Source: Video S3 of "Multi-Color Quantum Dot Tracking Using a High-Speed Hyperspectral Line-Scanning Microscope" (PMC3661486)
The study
The authors build a line-scanning microscope that records an emission spectrum at every pixel, and test whether it can track single membrane proteins labelled with quantum dots (QDs) of several colors on living cells.

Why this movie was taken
It is a test on the high affinity IgE receptor, FcεRI. Live RBL-2H3 rat basophilic leukemia cells carry IgE labelled with five QD colors (565, 585, 605, 625, 655 nm). The crosslinker DNP3 (1 nM) was added about 7 min before this acquisition, taken at 27 frames per second at 34–36 °C. Left: the imaged area, with spots colored by emission (blue/cyan shorter wavelength, yellow, red longer), two white boxes, and colored track lines. Right: normalized emission spectrum (about 490–730 nm) for each box, upper and lower. Symbols mark individual QDs: upper box, circle 585 and down triangle 605; lower box, diamond 565, square 605, up triangle 655. Clock in seconds, 11.31 to 38.23 s in the frames shown; scale bar 1 µm.

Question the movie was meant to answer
After crosslinker, how do the marked QDs in each box move relative to one another, and what does the spectrum show about which QDs are present over time?

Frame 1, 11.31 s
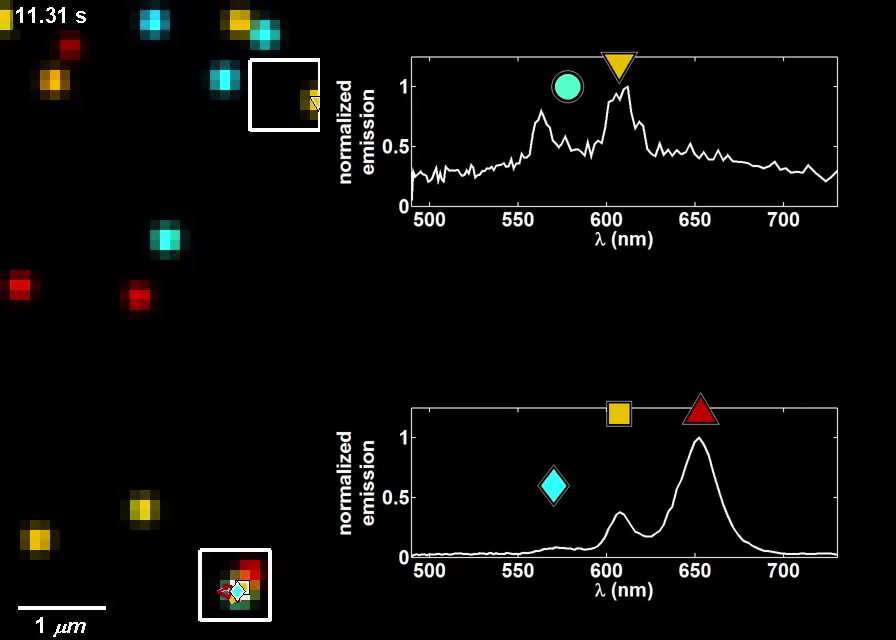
The mast-cell-like RBL-2H3 cell carries FcεRI, a receptor that holds IgE very tightly on its outer membrane face. Each receptor normally diffuses with its single bound IgE. From other work, multivalent antigen ties IgE-receptor complexes together; Lyn and Syk then signal from the aggregates toward degranulation, and cross-linked receptors slow within seconds to minutes [PMC6170560]. Here trivalent DNP3 has had about 7 min to crosslink anti-DNP IgE. The test is whether differently coloured QDs, each reporting an IgE-bound receptor, travel together when closer than the diffraction limit. Shared motion over time is stronger evidence of linkage than one close encounter.

At 11.31 s the membrane holds a mixed population. Most visible QDs stand apart, but since labelling is probably sparse, an isolated spot could still belong to an aggregate with unlabelled receptors. In the lower box the 565 and 605 QDs are marked less than 0.1 µm apart, a candidate linked pair. A trail left by the tracked 655 QD ends about 0.2 µm from them, but that QD is not marked now, and an unmarked 655-like receptor lies about 0.25 µm to the other side. The spectrum is therefore dominated by a 655 peak that need not come from a bound receptor. The faint 570 shoulder does not mean that the 565 QD is blinking, since QD565 is inherently dimmer than QD605 and QD655 [PMC3498293]. In the upper box only the 605 QD is marked, at the field edge; the 585 partner is not yet evident. The weak, noisy spectrum's extra peak near 563 nm probably comes from a neighbouring 565 QD.

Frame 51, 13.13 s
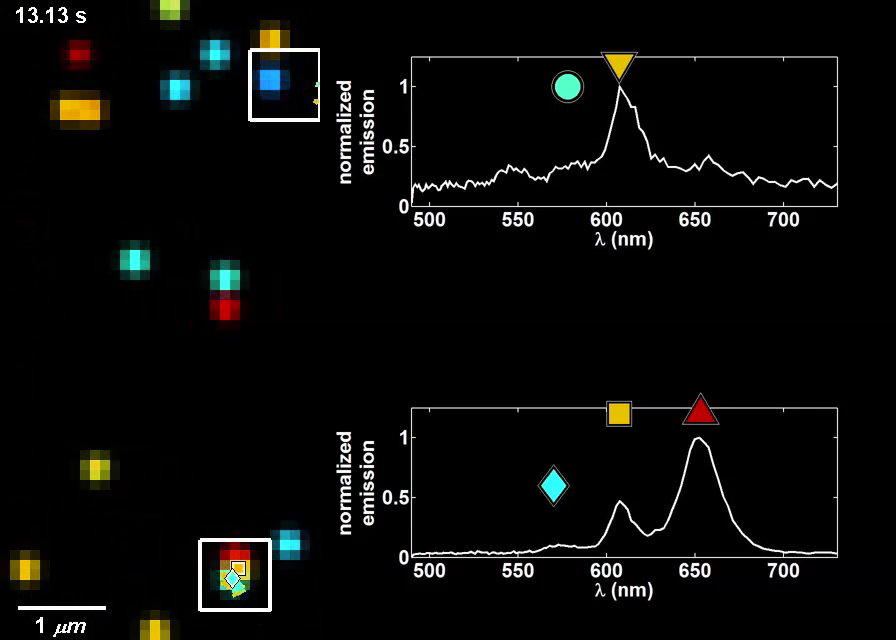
The 565 and 605 QDs in the lower box stay within about 0.1 µm of each other for 1.8 s and shift jointly by roughly 0.2 µm, as expected if DNP3 links their IgE-receptor complexes. Over the same period a separate 655-like receptor in mid-field covers about 1 µm, so the membrane is not generally immobile; the pair's slower motion fits an aggregate, although local confinement could do the same. The third candidate, the 655 QD, is not marked in this interval. Instead an unmarked 655-like receptor wanders from one flank of the pair to the other, at times almost overlapping it and mostly 0.2–0.4 µm away. It probably supplies much of the 655 peak, which is two to three times the 605 peak, so a bound 655 receptor is not yet shown.

In the upper box, the 605 QD dominates at first, then dims as a weak 585 contribution appears and both tracks reach the field edge; by 13.13 s 605 dominates again. This alternation probably reflects blinking and edge clipping, so it shows neither binding nor dissociation. A shorter-wavelength QD has also entered the box.

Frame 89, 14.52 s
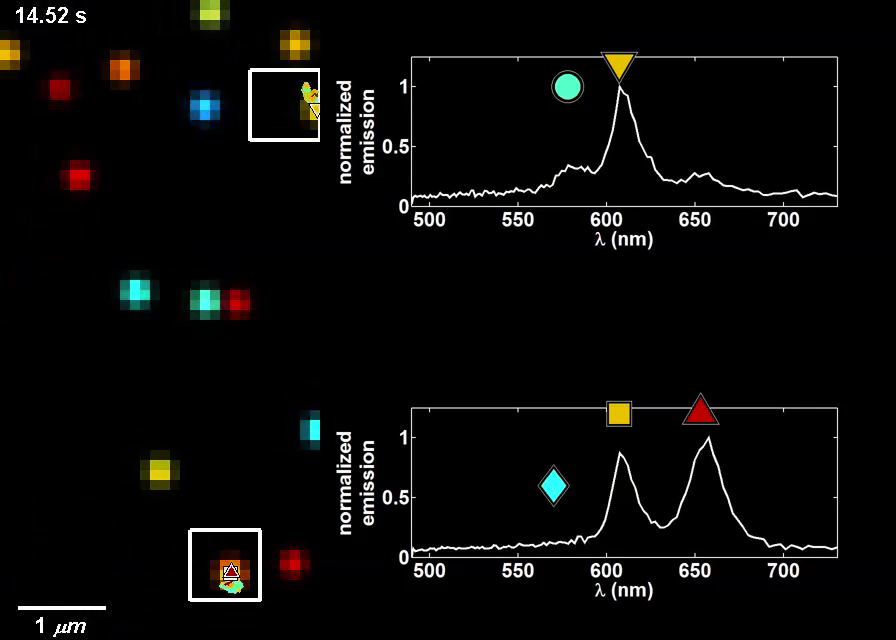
The 655-like receptor beside the lower aggregate now leaves, and a 655 QD then lights up on the aggregate itself. The neighbour steps away at about 13.3 s, ending roughly 0.7 µm off, and the 655 peak drops from about twice the 605 peak to below it, down to 0.4 by 14.08 s, so the neighbour had supplied much of that signal. The 565 and 605 QDs meanwhile remain together until the 565 QD goes unmarked after 14.37 s. At 14.45 and 14.52 s the 655 QD is marked for the first time in this clip, within about 0.1 µm of the 605 QD, and its peak matches or exceeds 605 while the neighbour is seen separately. A bound 655 QD leaving a dark state fits best because its earlier trail ended close by, but fresh capture of a receptor is not excluded. The aggregate drifts only 0.15 µm or so. For the 565 QD a dark state is likelier than release.

The 585- and 605-labelled receptors in the upper box now look like a candidate linked pair. After they re-enter from the field edge, both markers coincide at about 13.6, 14.1 and 14.3 s on overlapping tracks, and the spectrum gains a 585 shoulder beside its 605 peak. At 14.52 s only 605 is marked, but the shoulder persists, so separation is not shown. The shorter-wavelength neighbour has left the box, while a 655-like receptor near the pair from 14.23 s explains the small 655 bump.

In mid-field, a shorter-wavelength and a 655-like receptor stay near each other, but their changing 0.2–0.4 µm spacing suggests neighbours rather than a DNP3-bridged pair.

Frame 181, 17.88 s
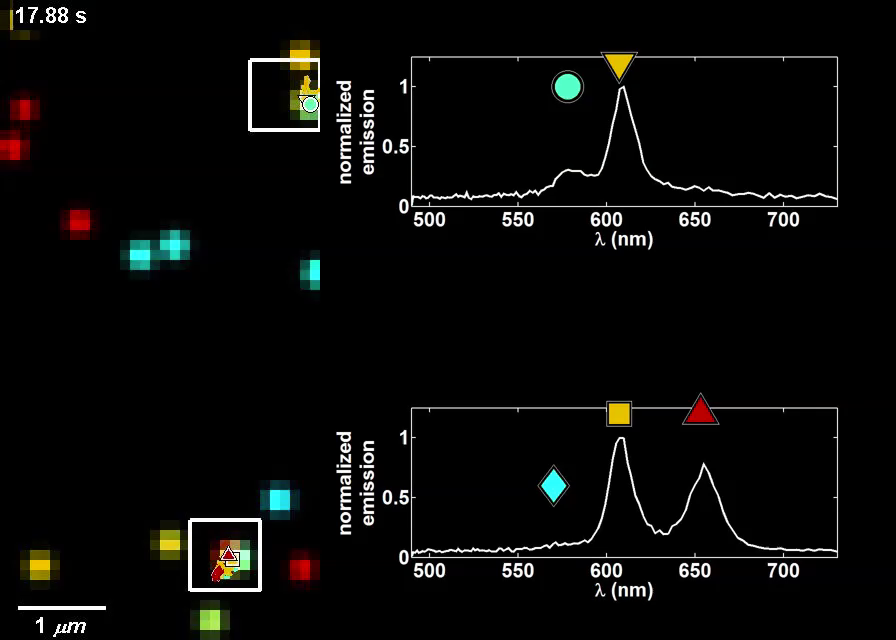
DNP3-exposed receptors now separate into lasting partnerships and brief encounters. In the upper box, the 585- and 605-labelled receptors stay together along the field edge for about 3 s more, with the 585 shoulder persisting beside 605, so the case for a crosslinked pair grows. A 605-like neighbour about 0.6 µm away may add to the 605 peak.

In the lower box, the 605 and 655 QDs now wander together, marked side by side in about half the images with a typical separation of 0.1 µm. They appear up to 0.15–0.25 µm apart at moments, near 15.9 and 16.7 s, then closer again, so this is probably localization error or flexing rather than dissociation. The 655 peak ranges from slightly above the 605 peak near 15.2 s to about 0.2 of it at 17.73 s, then recovers to 0.8, consistent with blinking. The 565 QD has not been lost: it is marked within about 0.15 µm of the 655 QD at 16.34 and 17.07 s, so all three receptors remain candidates for one aggregate. A shorter-wavelength QD beside them at 17.88 s is probably the same 565 QD; the spectrum barely registers it.

In mid-field, what appears to be the same 655-like receptor moves off from its earlier neighbour, overlaps another at 17.3 s, and is 0.8 µm away by 17.88 s: proximity without lasting linkage.

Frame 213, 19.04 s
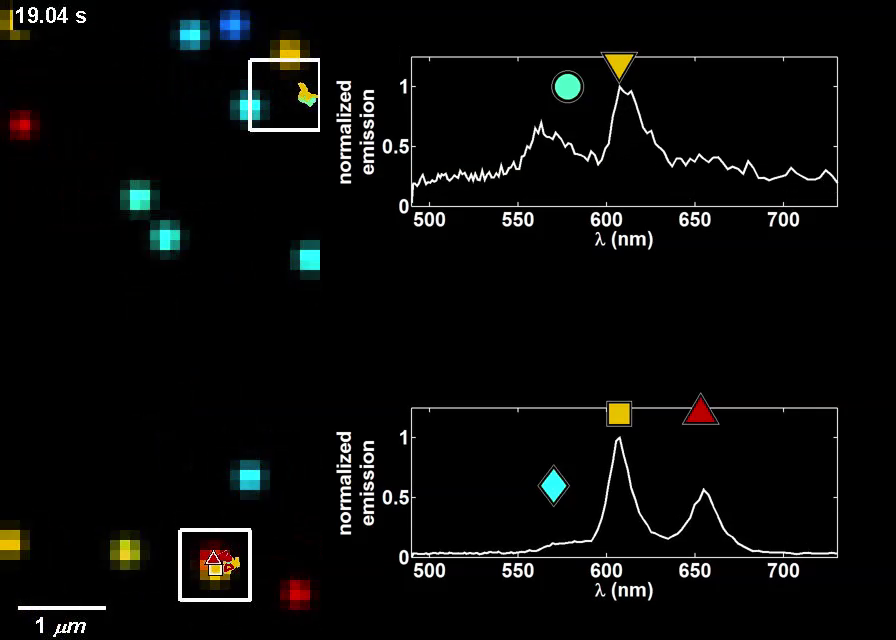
The 565-labelled receptor is still part of the lower aggregate, as far as its position can show. After about 1.3 s unmarked, its marker returns beside the 605 and 655 QDs at 18.39–18.53 s and again at 18.82–18.97 s, with a slight shoulder near 570 nm. Repeated return to the same partners fits blinking better than release. The trio meanwhile drifts only about 0.15–0.2 µm. At 19.04 s the 565 QD is unmarked again.

Nearby, two 565-like receptors stay 0.3–0.45 µm apart for about 0.4 s, come within 0.2 µm at 18.31 s, then lie about 0.7 µm apart 0.2 s later. This encounter shows free receptors outpacing the aggregate, though same-colour QDs could swap identities.

In the upper box, the 585–605 pair persists until at least 18.60 s; by 18.90 s neither is marked. Joint blinking, exit past the field edge or loss of focus could explain this, and dissociation need not be invoked. The noisy spectrum's new 563 nm peak comes from a 565-like neighbour; its residual 605 signal may come from the 605-like neighbour.

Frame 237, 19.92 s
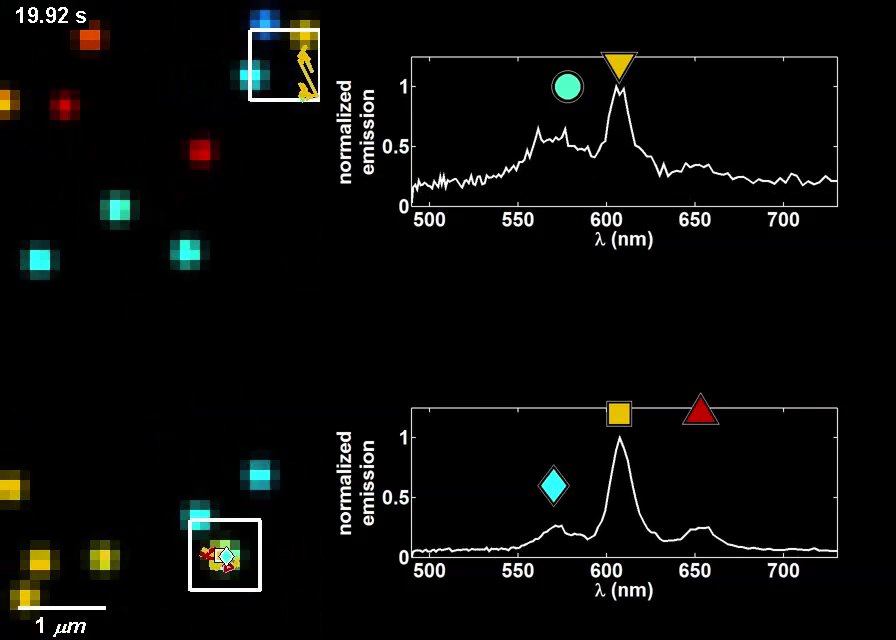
The lower trio now gives its clearest sign of being one aggregate. The 565, 605 and 655 QDs take turns fading, yet each remains or reappears within about 0.2 µm of the others. The 565 QD is marked repeatedly from 19.12 to 19.63 s, drops out at 19.77 s and returns at 19.92 s, which further favours blinking over release. The 655 peak nearly equals 605 at 19.77 s, then falls to about 0.25 as its marker disappears, probably another blink. The 655 receptor lies first on one side of its partners, then the other, as expected from localization error or flexing. The aggregate shifts only about 0.15 µm, while a passing 565-like receptor may add slightly to the short-wavelength shoulder.

In the upper box, the 605 track jumps about 0.5 µm by 19.48 s, close to where the 605-like neighbour had been. The tracker has probably switched receptors: at 19.77 s 585-like emission is visible at the field edge, about 0.3 µm from the 605 marker and nearer the pair's old track. The jump therefore does not show that the pair dissociated.

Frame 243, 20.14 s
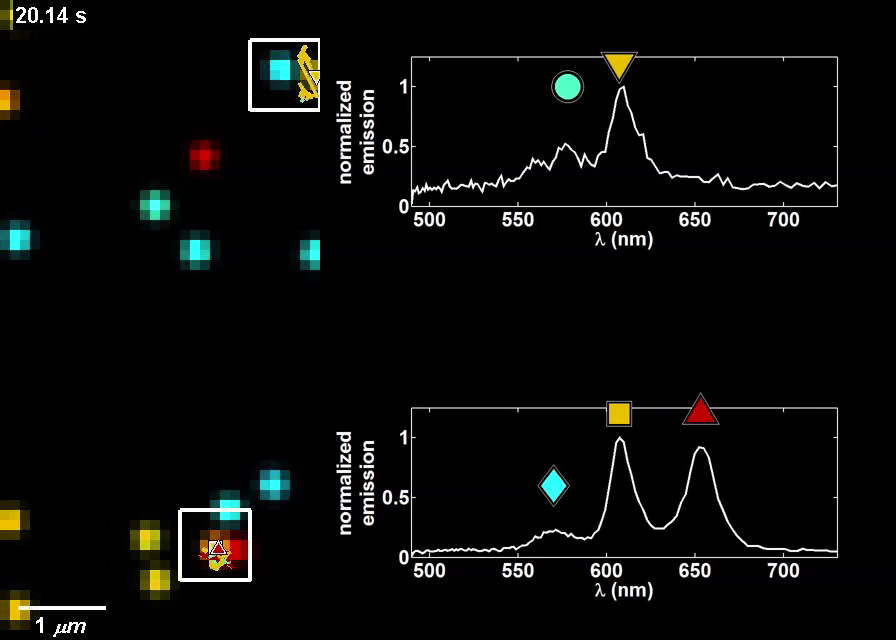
The lower aggregate stays together while different QDs take turns emitting. The 605 QD alone is marked at 19.99 s, the 565 QD lies with its partners at 20.06 s, and 605 and 655 coincide at 20.14 s. The group drifts only about 0.15 µm. The 655 peak rises from about 0.25 to 0.9 of 605, as expected if the 655 QD left a dark state. However, another 655-like receptor appears about 0.25 µm away and probably adds to that peak, so the rise is not a count of bound receptors. A 565-like neighbour also skirts the aggregate, so the short-wavelength shoulder is partly ambiguous.

Elsewhere, one 565-like receptor travels about 0.45 µm, but others and a 655-like receptor move 0.1 µm or less, so slow motion alone does not identify crosslinking.

In the upper box, 605 is marked again near its earlier track, leaving both a tracker switch and a real excursion possible. A bump near 578 nm hints that the 585 QD is present, but it is unmarked, and a 565-like neighbour contributes nearby.

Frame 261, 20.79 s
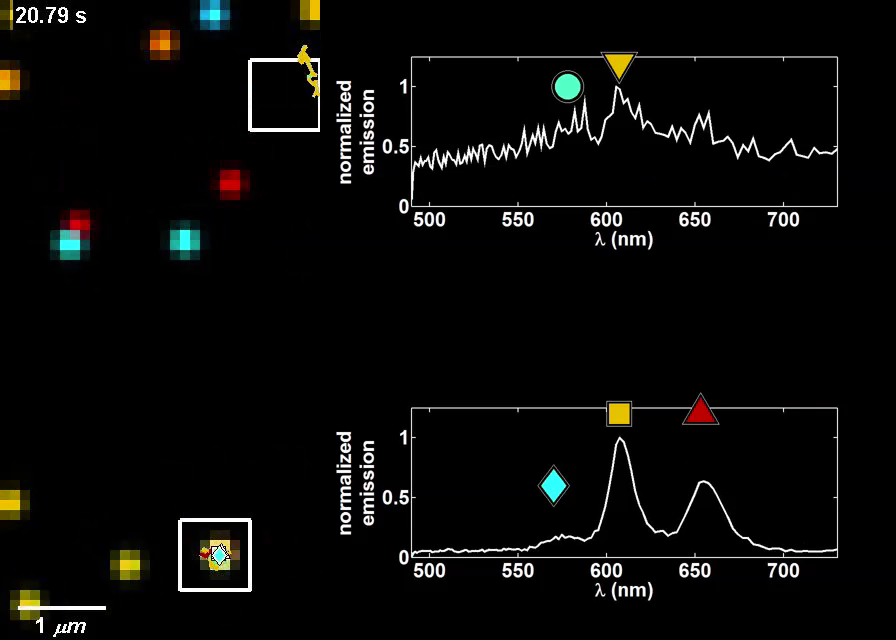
Both candidate complexes hold together, and neighbouring receptors explain part of their changing spectra. The lower aggregate drifts only about 0.12 µm. Its 655 peak first matches 605 at 20.36 s, then drops to about 0.55 by 20.50 s as the separate 655-like signal beside it fades from view. That supports a neighbour's contribution to the earlier rise, although blinking of the bound 655 QD could do the same. At 20.65 s the 565 QD is marked within the aggregate while the 565-like neighbour is visible outside it, so these are two different receptors.

In the upper box, 585 is marked at 20.21 s, then 605 at 20.36 and 20.65 s, at nearly the same place on the field edge, which favours a persisting pair. A second 605-like receptor lies about 0.5 µm away, making the earlier track jump more likely a tracker switch. By 20.79 s the noisy spectrum shows little signal, so the pair's state is unknown.

In mid-field, a 655-like receptor covers about 0.6 µm in 0.3 s and comes near a 565-like one, so far only an encounter.

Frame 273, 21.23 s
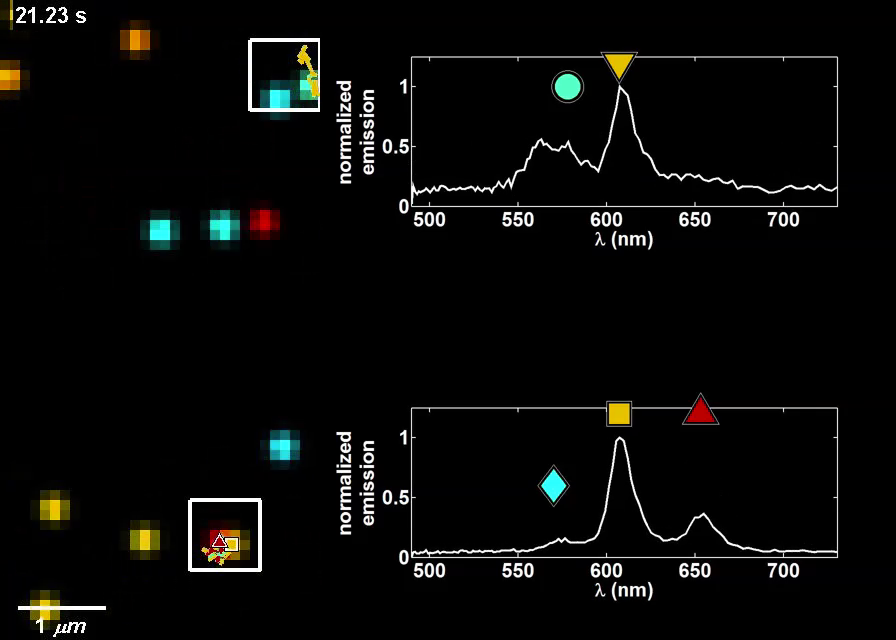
The pair at the field edge is probably still linked, and its silence near 20.8 s was temporary. After about 0.2 s without visible emission in the upper box, the 605 QD is marked again at 21.01 s close to its earlier position, and at 21.23 s a spot resembling 585 sits at almost the same place. The spectrum regains 605, with short-wavelength bumps near 563 and 578 nm. A 565-like receptor passing within about 0.25 µm explains the first; the second may be the 585 QD.

In the lower aggregate, the 565 QD is marked through 21.16 s; at 21.23 s only 605 and 655 are, about 0.15 µm apart. The group drifts only 0.1–0.2 µm. Its 655 peak falls from 0.63 to 0.25, then recovers to 0.36, consistent with blinking. Each plotted spectrum persists across several images, so it cannot time individual blinks.

In mid-field, a neighbouring 565–655 pair separates to about 0.6 µm by 21.01 s, favouring an encounter over linkage.

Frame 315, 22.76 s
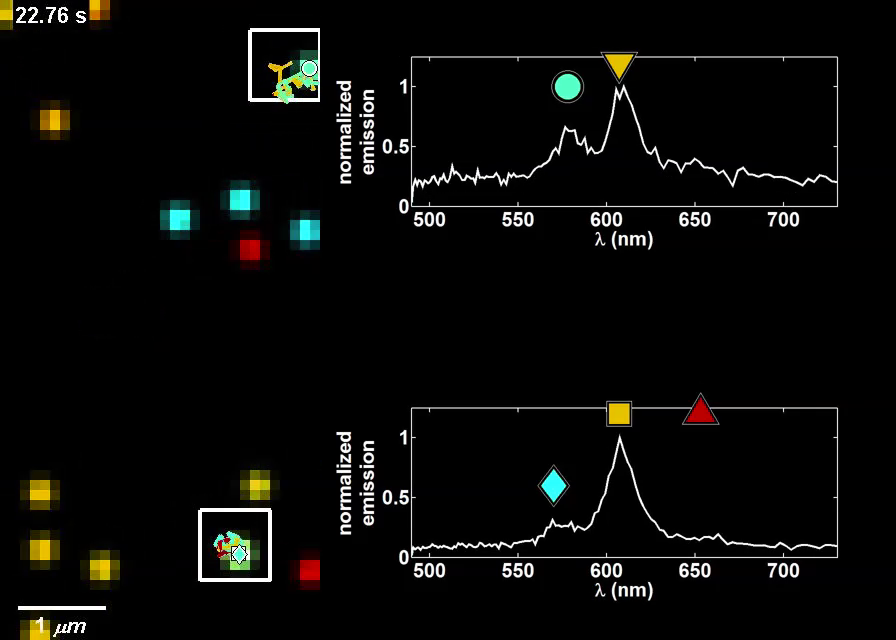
The pair at the field edge gives its best evidence yet of linkage by making a round trip. The 605-labelled receptor moves about 0.3 µm into the field by 21.52 s, and from 21.74 to 22.25 s the 585 marker sits on it, so both are seen moving away from the clipped edge. They reach about 0.45 µm from the edge by 22.6 s. With the 565-like neighbour gone, the 585 shoulder stays at about 0.35–0.65, supporting the earlier guess that the 578 nm bump was the 585 QD. At 22.76 s only 585 is marked, back at the edge in a weak, noisy spectrum, so separation is not shown.

The lower aggregate drifts less than 0.2 µm, and its 565 QD is marked in most images here. Its 655 peak recovers to 0.45, then almost vanishes by 22.54 s, while 565 and 605 coincide at 22.76 s. Blinking is likeliest, although a 655-like receptor now about 0.8 µm away leaves release possible. The 565 shoulder reaches 0.3, perhaps partly because 605 dims, since the spectrum is normalized.

Mid-field 565- and 655-like receptors keep meeting and rearranging without a lasting pair.

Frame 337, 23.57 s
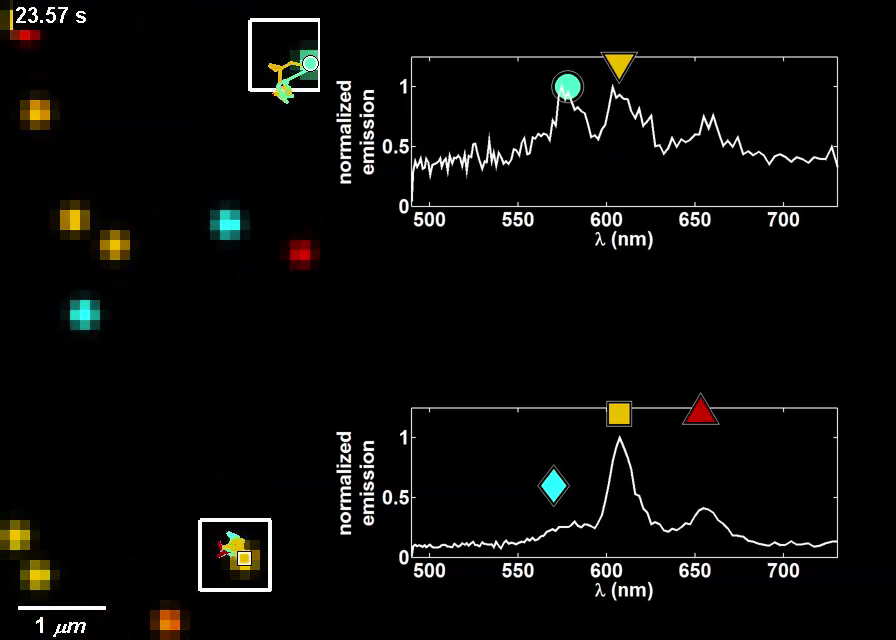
The bound 655-labelled receptor has probably returned to view in the lower aggregate, which weakens the release option left open at 22.76 s. By 22.91 s long-wavelength emission lies beside the marked 605 QD and its 655 peak equals the 605 peak, then drops to 0.25 and recovers to 0.4. Blinking fits this best, although the 655-like neighbour is no longer seen and could have wandered in. The aggregate meanwhile moves only about 0.1 µm.

The 585–605 pair probably persists at the field edge. The 585 marker recurs at nearly the same spot through brief gaps, while 605 emission remains in the spectrum. By 23.57 s the two peaks are nearly equal, but the signal is weak, so this says little about stoichiometry.

In mid-field, a 565-like receptor overlaps a 655-like one at 23.27 s. The nearest candidate is 0.45 µm away by 23.42 s and 0.9 µm by 23.57 s, an encounter too short to indicate stable crosslinking. Spatial overlap alone therefore cannot identify an aggregate.

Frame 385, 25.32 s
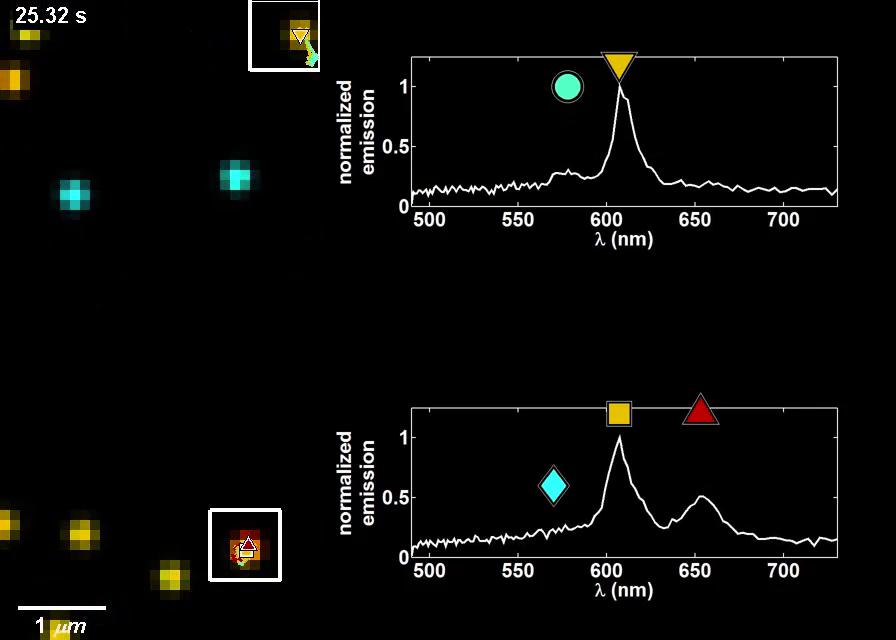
The field-edge pair now repeats its joint motion, strengthening the case that DNP3 links its two receptors. The 585 and 605 markers alternate near their earlier position until about 24.4 s, and both are unmarked at 24.73 s. The 585 QD then appears about 0.3–0.4 µm away by 25.03 s, both markers lie together there at 25.10 s, and 605 is within about 0.1 µm of that place at 25.32 s. The near-equal peaks at 23.57 s give way to a dominant 605 peak with a 585 shoulder of about 0.3, probably through blinking and edge clipping.

In the lower aggregate, the 655 QD is marked again from 23.71 s, and 605 and 655 stay within about 0.15 µm from 24.44 s while the group drifts only about 0.1 µm. At 23.86 s, long-wavelength emission lies beside 605 while a separate 655-like receptor is visible about 0.9 µm away, so the neighbour need not explain the aggregate's signal. The 655 peak swings from about 0.3 of the 605 peak to above it near 24.3 and 24.8 s, as blinking would predict. The 565 QD is marked once, at 23.71 s, about 0.15 µm from 655, then stays unmarked.

In mid-field, a 655-like receptor approaches a 565-like one to about 0.5 µm, then moves off without pairing.

